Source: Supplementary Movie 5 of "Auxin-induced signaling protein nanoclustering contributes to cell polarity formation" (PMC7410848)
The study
The authors examine how membrane lipids, cell-surface proteins and cortical microtubules behave in the puzzle-piece-shaped pavement cells of the Arabidopsis cotyledon epidermis, with and without the plant hormone auxin, using staining, mutants, drugs and single-particle tracking.

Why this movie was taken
It is an example of the tracking data for TMK1, a transmembrane receptor-like kinase at the plasma membrane. A pavement cell of a 2-3-day-old cotyledon expresses TMK1-GFP (green) from the TMK1 promoter. No treatment is stated for this movie. It is a single TIRF view of the outer (periclinal) cell surface, acquired at 10 frames per second for 200 frames; the file has about 101 frames, and the printed clock runs from 0 to 20 s. Coloured lines are software (Imaris) tracks of particles, showing only the last 10 time points; line colour encodes absolute time on the printed bar (blue early, red late), not a second marker. Scale bar 2 µm.

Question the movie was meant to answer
How is TMK1-GFP distributed at the cell surface, and how, if at all, do its particles move over seconds?

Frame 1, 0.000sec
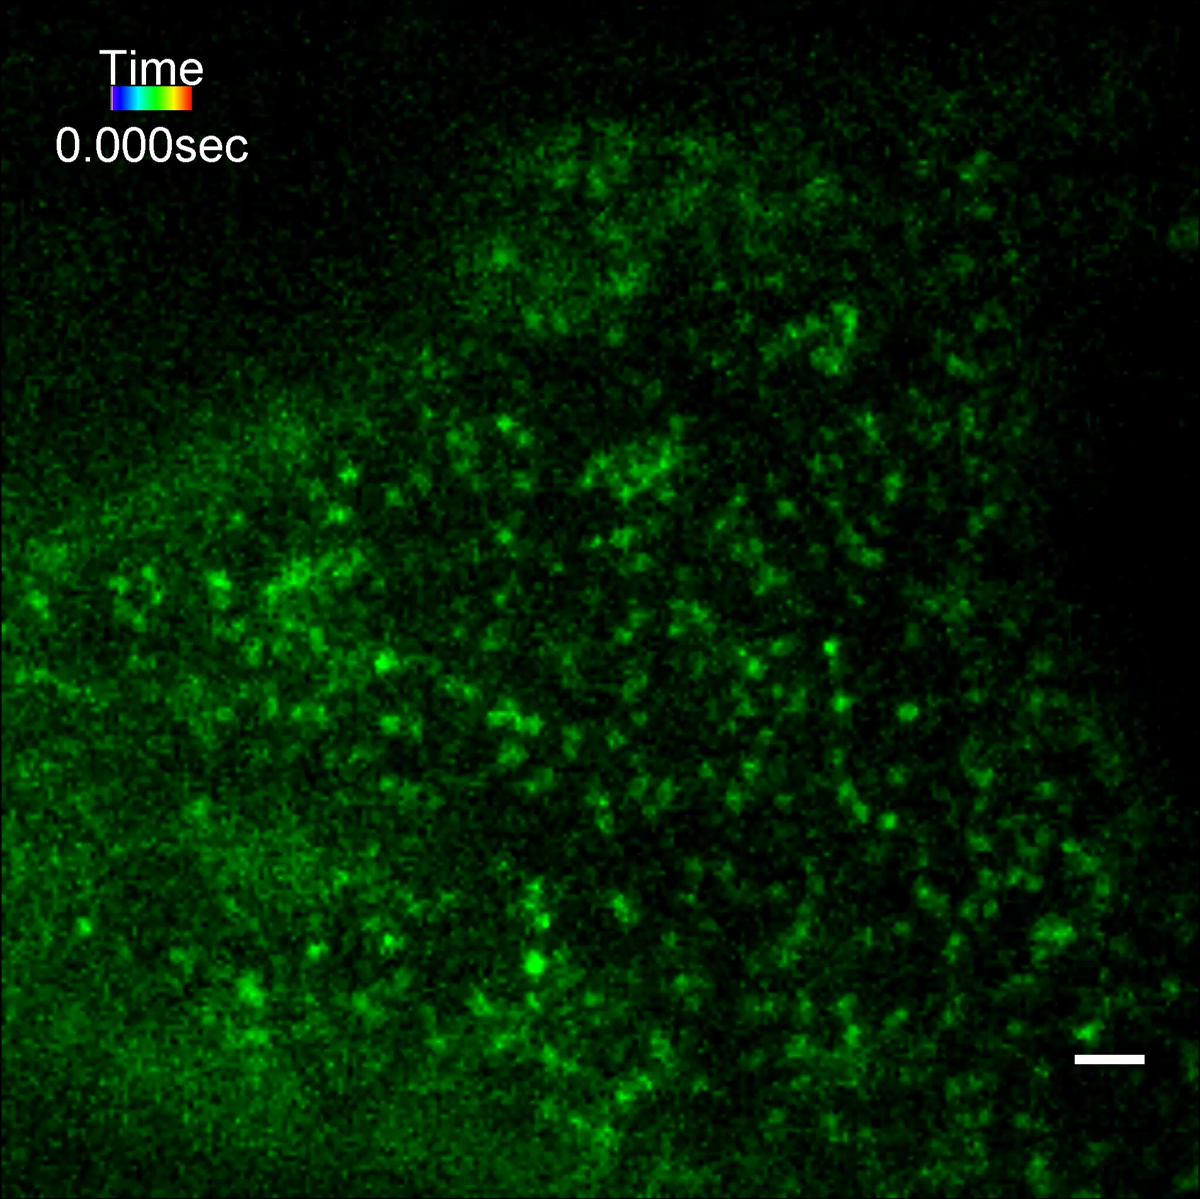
The pavement cell has spread its TMK1 receptor unevenly over its outer plasma membrane, as many separate foci rather than a uniform sheet. TMK1 is a single-pass receptor-like kinase with an extracellular leucine-rich-repeat region and a cytoplasmic kinase domain. Other work links the TMK family to auxin activation of the ROP2 and ROP6 GTPases, which organise cortical actin in lobes and microtubules in indentations of these cells (PMC4170102). Receptors in plant membranes often sit in nanodomains, where lipid order, the cell wall and the cortical cytoskeleton can restrict their diffusion; for other Arabidopsis membrane proteins, wall and cytoskeleton have both been shown to matter (PMC6601011). That confinement matters because it sets how often receptors meet partners. The experiment asks whether TMK1 particles stay put, wander or travel over 20 seconds.

At time zero, TMK1-GFP foci differ in brightness, probably reflecting different receptor numbers. Most are isolated, while some merge into irregular patches and a few form a short, curved row, which may be chance or alignment along something beneath the membrane. At roughly 0.4 µm the foci are near the optical limit, so their true size is unknown, and some could be vesicles just under the membrane. The hazier regions may be dispersed receptor or membrane lying out of focus. No tracks exist yet, so mobility remains open.

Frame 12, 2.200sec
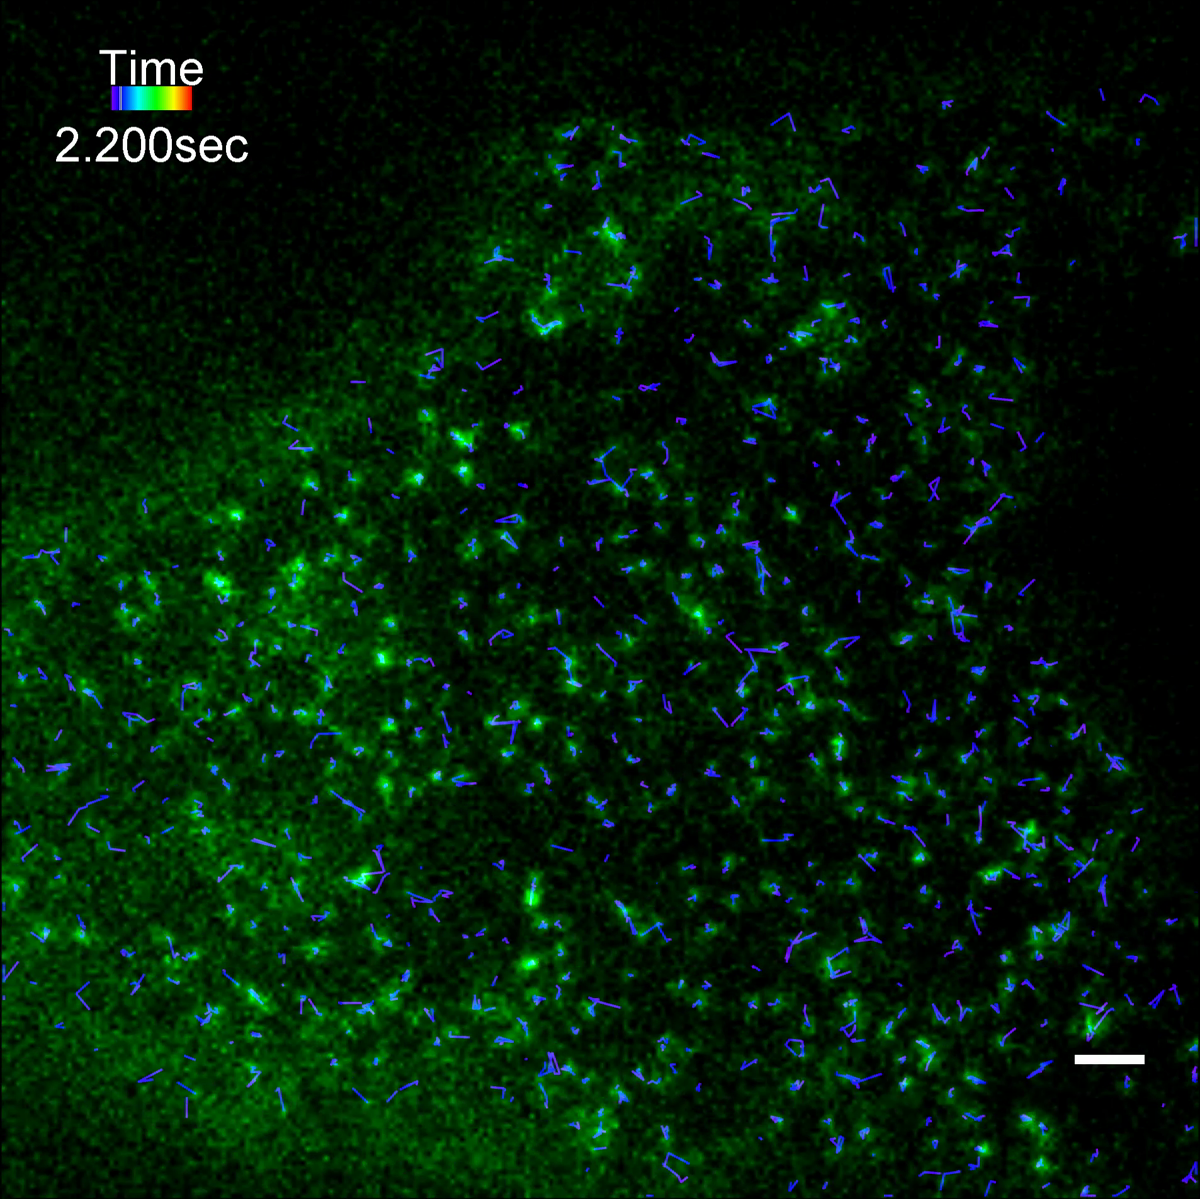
The cell holds much of its TMK1 within small areas of membrane while a minority of particles appears to range further, so the population is mixed. Most tracks are compact, kinked scribbles a few tenths of a micrometre across. About 3% of track clusters extend beyond a micrometre, with no shared direction across the cell. This fits confined or slow lateral diffusion better than motor-driven transport along a common track. The restraint is probably lipid order, the wall or the cortical cytoskeleton, though none is visible here. Short tracks also include localisation error. No single 0.2 s step is longer than about 0.65 µm, which looks like a limit on linking, so a faster receptor would break its track; the longest steps between crowded foci may also be linking mistakes.

Several of the brightest foci are still in nearly the same places after 2.2 s, whereas the irregular central patch has broken up and new bright foci stand out nearby. Receptors may be regrouping, or particles may be entering and leaving the TIRF layer. The curved row is no longer clear, which weakens the case for stable alignment.

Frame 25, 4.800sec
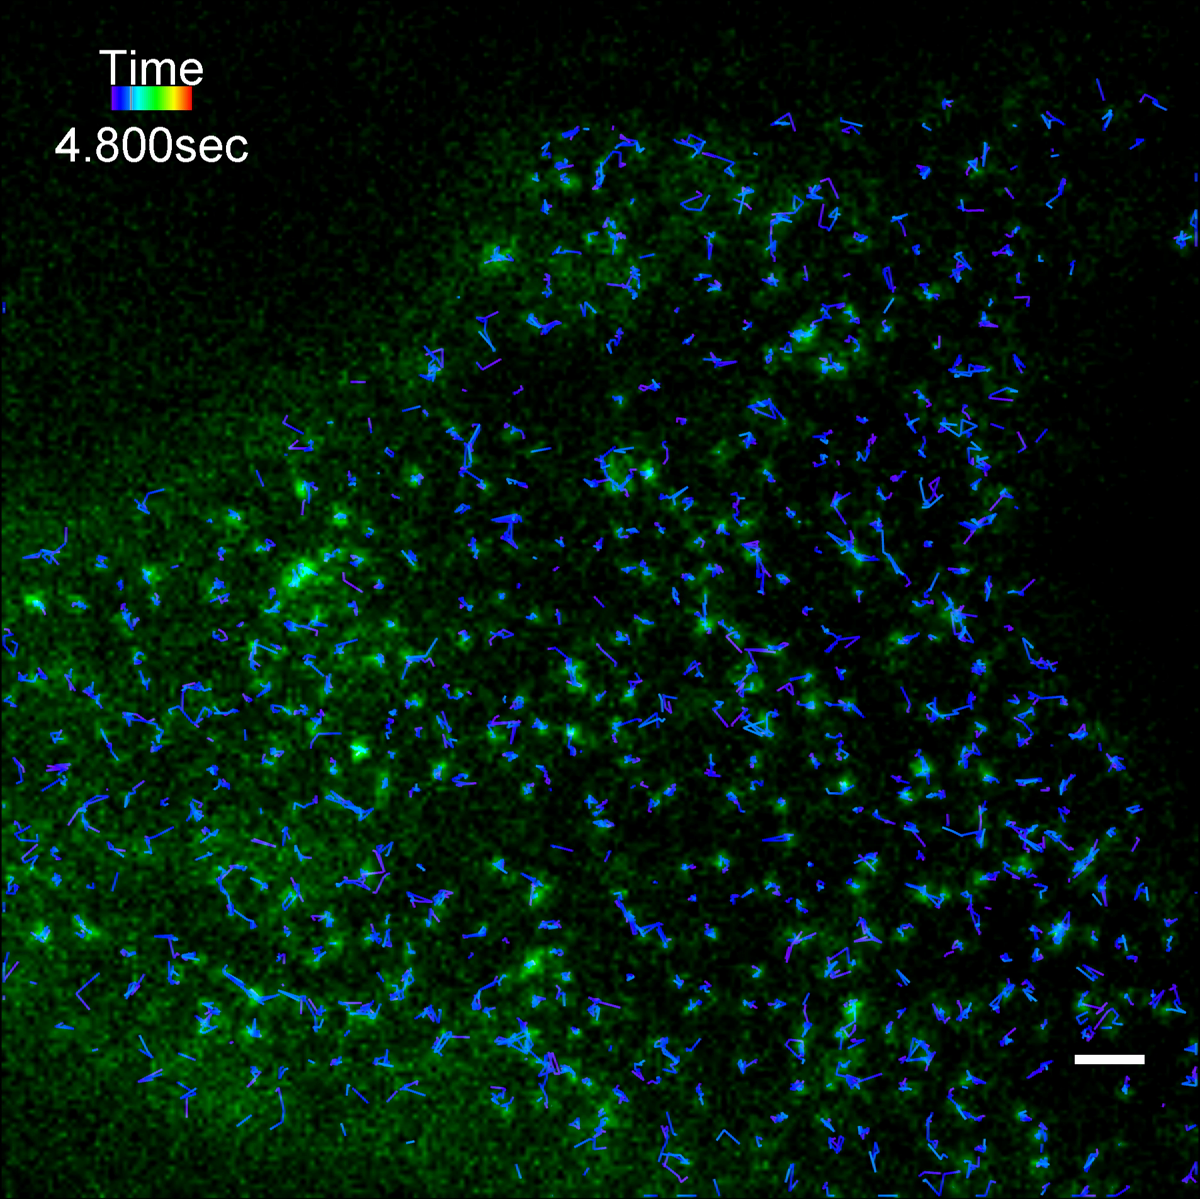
The cell keeps its overall TMK1 pattern while individual foci come and go, so the surface population is stable but its local members are not. Several foci that were bright at 2.2 s have faded by 4.8 s, and others have appeared. One hazy patch dims and brightens repeatedly in nearly the same place, as if receptors revisit a favoured site or membrane there shifts in and out of the TIRF layer. Bleaching could explain some losses, but not the recoveries.

Most particles still trace compact, folded paths, which strengthens the case for confinement. A minority have now covered about 1–1.5 µm, in varied directions and often with turns, probably by diffusing between confining areas, though mislinking in crowded regions remains possible.

The denser tracks do not show that TMK1 has been recruited: many lines from around 2 s remain drawn, so the display is accumulating older paths.

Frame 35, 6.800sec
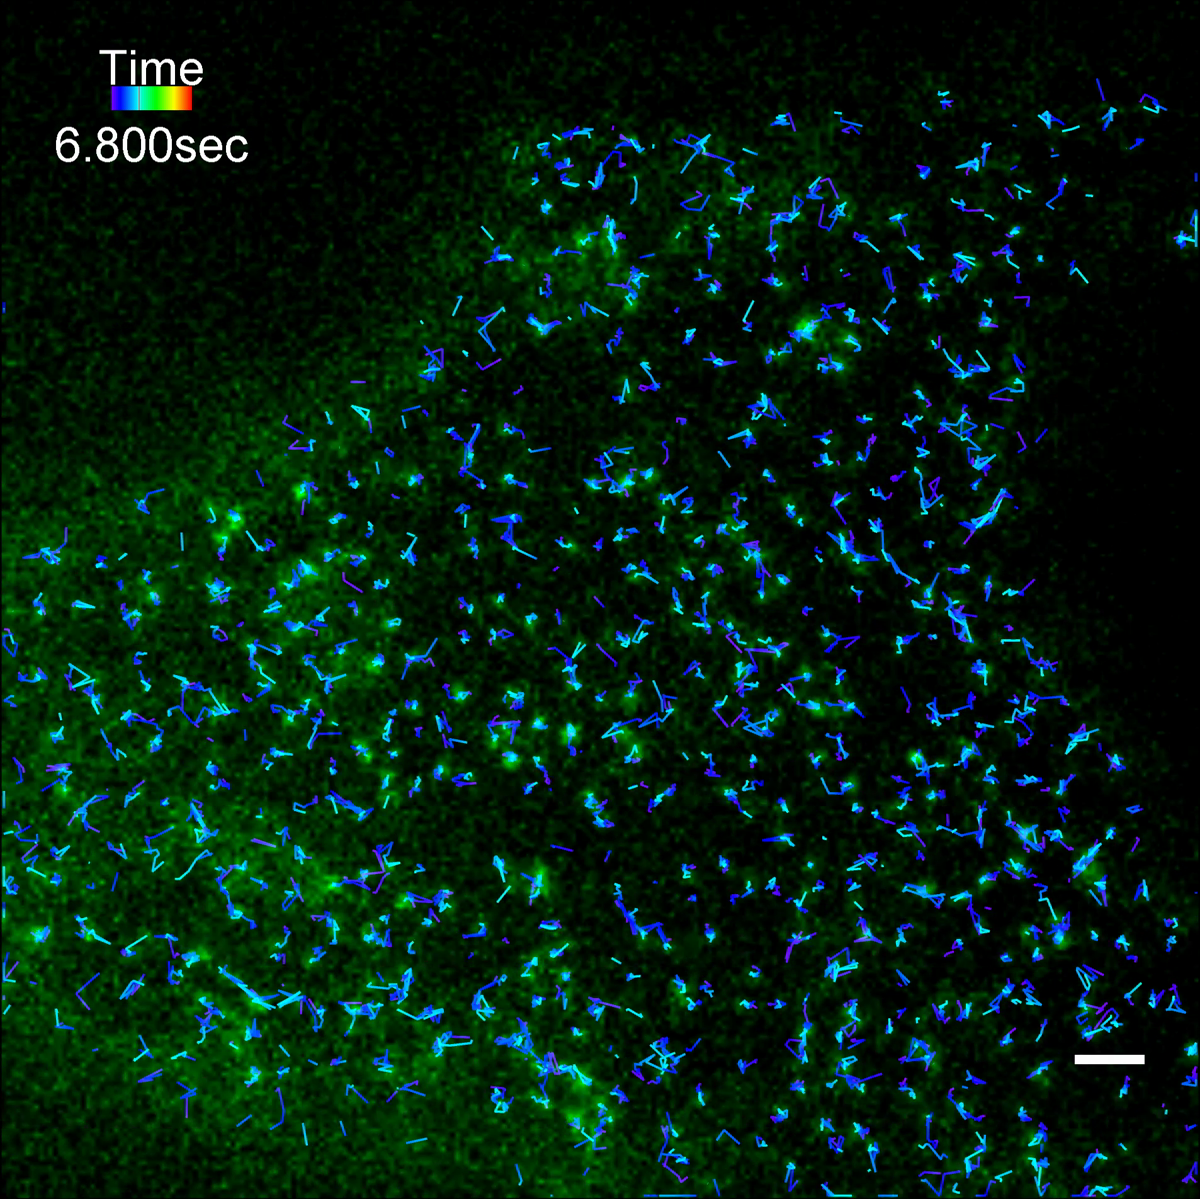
The cell is still confining most of its TMK1 locally, and the newest track segments suggest that some confining sites outlast individual detections. Of the track drawn in the last 2 s, 83% lies within 0.2 µm of paths drawn 3 s earlier, against 28% expected by chance in so crowded a field. As a rough comparison, a receptor diffusing freely at 0.1 µm²/s would typically move about 0.9 µm in 2 s. Receptors may be held in lasting nanodomains, or different receptors may visit the same places.

Individual foci continue to turn over. A cluster in the upper part of the cell flickers rather than staying lit: it is bright at 5.6 s, dim from 5.8 to 6.6 s and bright again at 6.8 s. A hazy patch in the left part fades, recovers and is weak again by 6.8 s, so its present dimness need not mean TMK1 has left.

Near the lower edge of the cell, a few tracks form a chain of 1–2 µm. Receptors could be following a cortical barrier there, but linking between neighbours could produce the same line.

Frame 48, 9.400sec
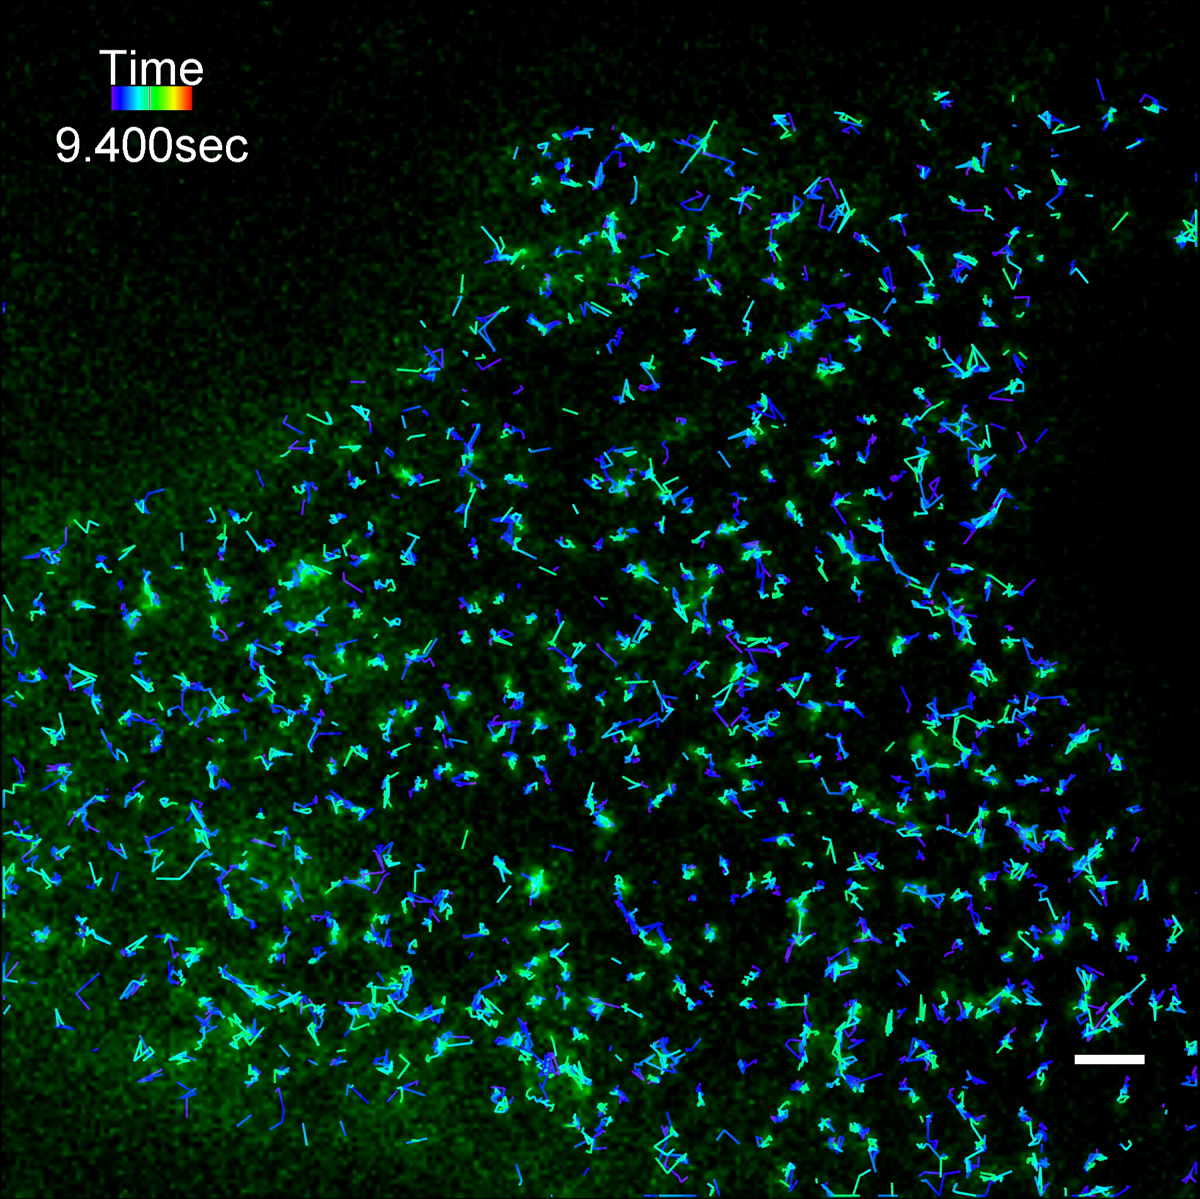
The cell keeps TMK1 in the same small territories even as the brightness of each one changes, which strengthens the idea that the sites outlast their occupants. About 70% of the newest track lies within 0.2 µm of paths drawn 5 s earlier, against 30% by chance, and the array of tracks neither drifts nor spreads. Two foci in the lower middle of the cell are detected in nearly every frame and collect tight new segments, so receptors there are probably held or repeatedly recaptured. A patch in the left part of the cell varies in strength but keeps its place.

The cluster in the upper part of the cell is dim at 9.4 s, but it has already dipped and recovered several times, so this need not be a lasting loss. Several central foci have also dimmed, while others have brightened. Dispersal, bleaching or a small shift in depth could each explain the dimming.

A long curved path near the right margin has hardly been retraced, suggesting a single excursion rather than a shared route. New straight paths of 1–2 µm elsewhere are built from several steps of no more than about 0.65 µm, so they may be rapid excursions or chains of mislinked neighbours, but not single leaps.

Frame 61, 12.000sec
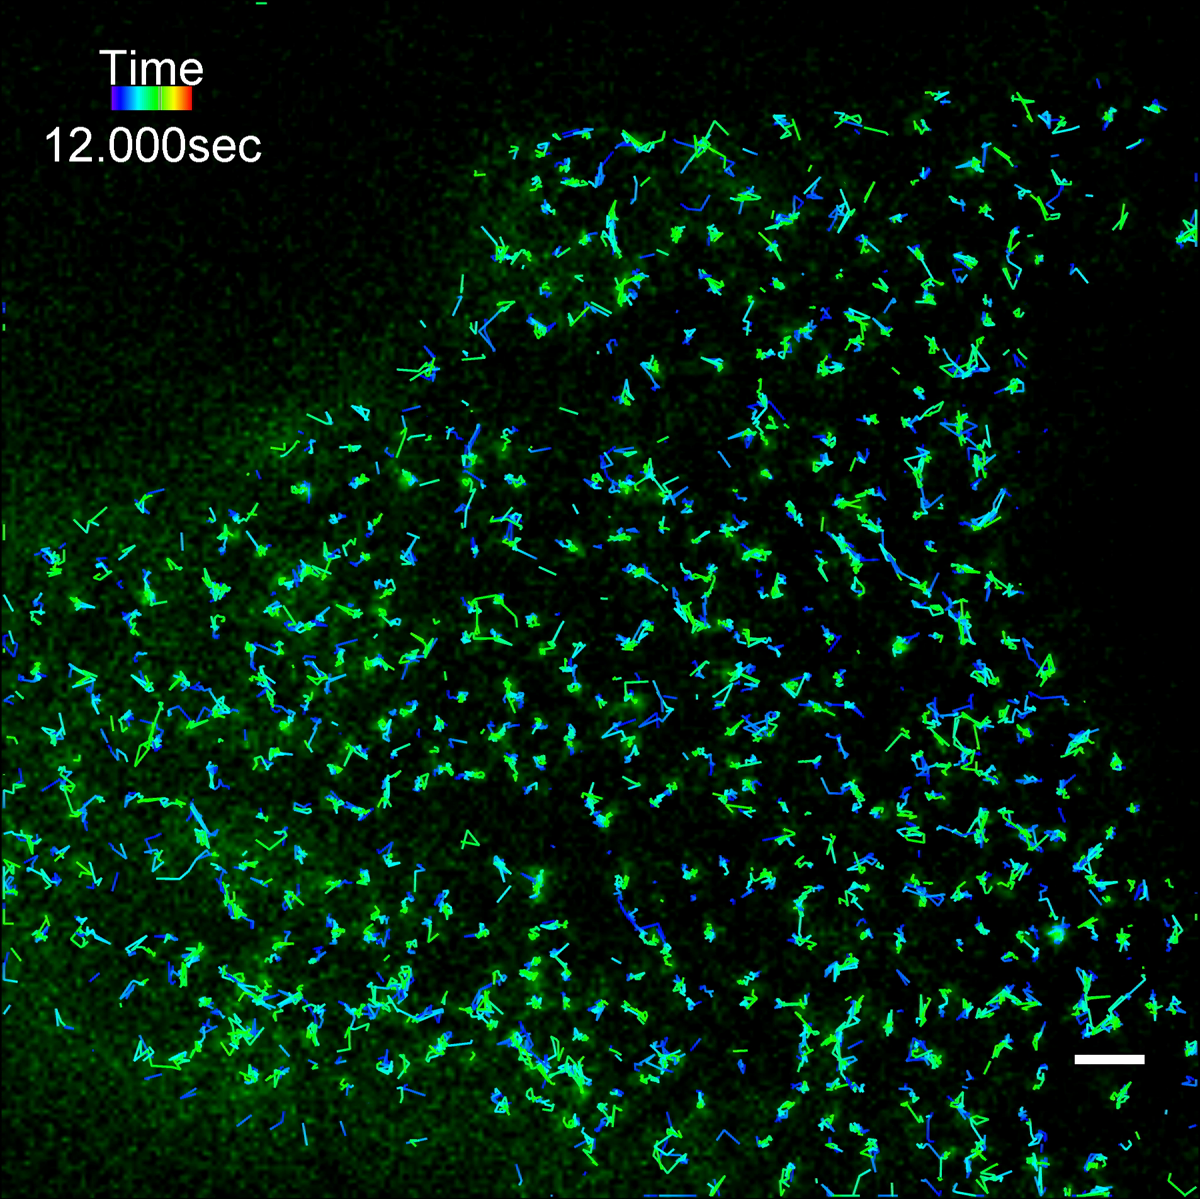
The cell keeps renewing the TMK1 detections in its established territories without spreading the receptor into a new pattern. The display holds about 10 s of history, so the earliest paths have now dropped out, yet newer segments occupy much the same places: 60% of the newest track lies within 0.2 µm of paths drawn 8 s earlier, against 29% by chance. Because old paths are being dropped, this overlap is better evidence for lasting sites than simple accumulation was. Foci in the lower middle of the cell and another near the right margin remain, probably because receptors are held or recaptured there, and the upper cluster brightens again at 9.8 and 10.8 s.

A minority still range further: left of the cell's centre, an open loop about 1.4 µm across appears by 10.8 s, and a straighter path of similar length forms farther left. Neither direction is shared by neighbouring tracks, so diffusion or mislinking remains likelier than directed transport. The long curved path near the right margin still has little retracing, supporting a single excursion.

The whole field looks dimmer by 12.0 s, but the diffuse signal falls beyond the cell's edge as well, so the weaker haze in the left part of the cell is not evidence of receptor loss.

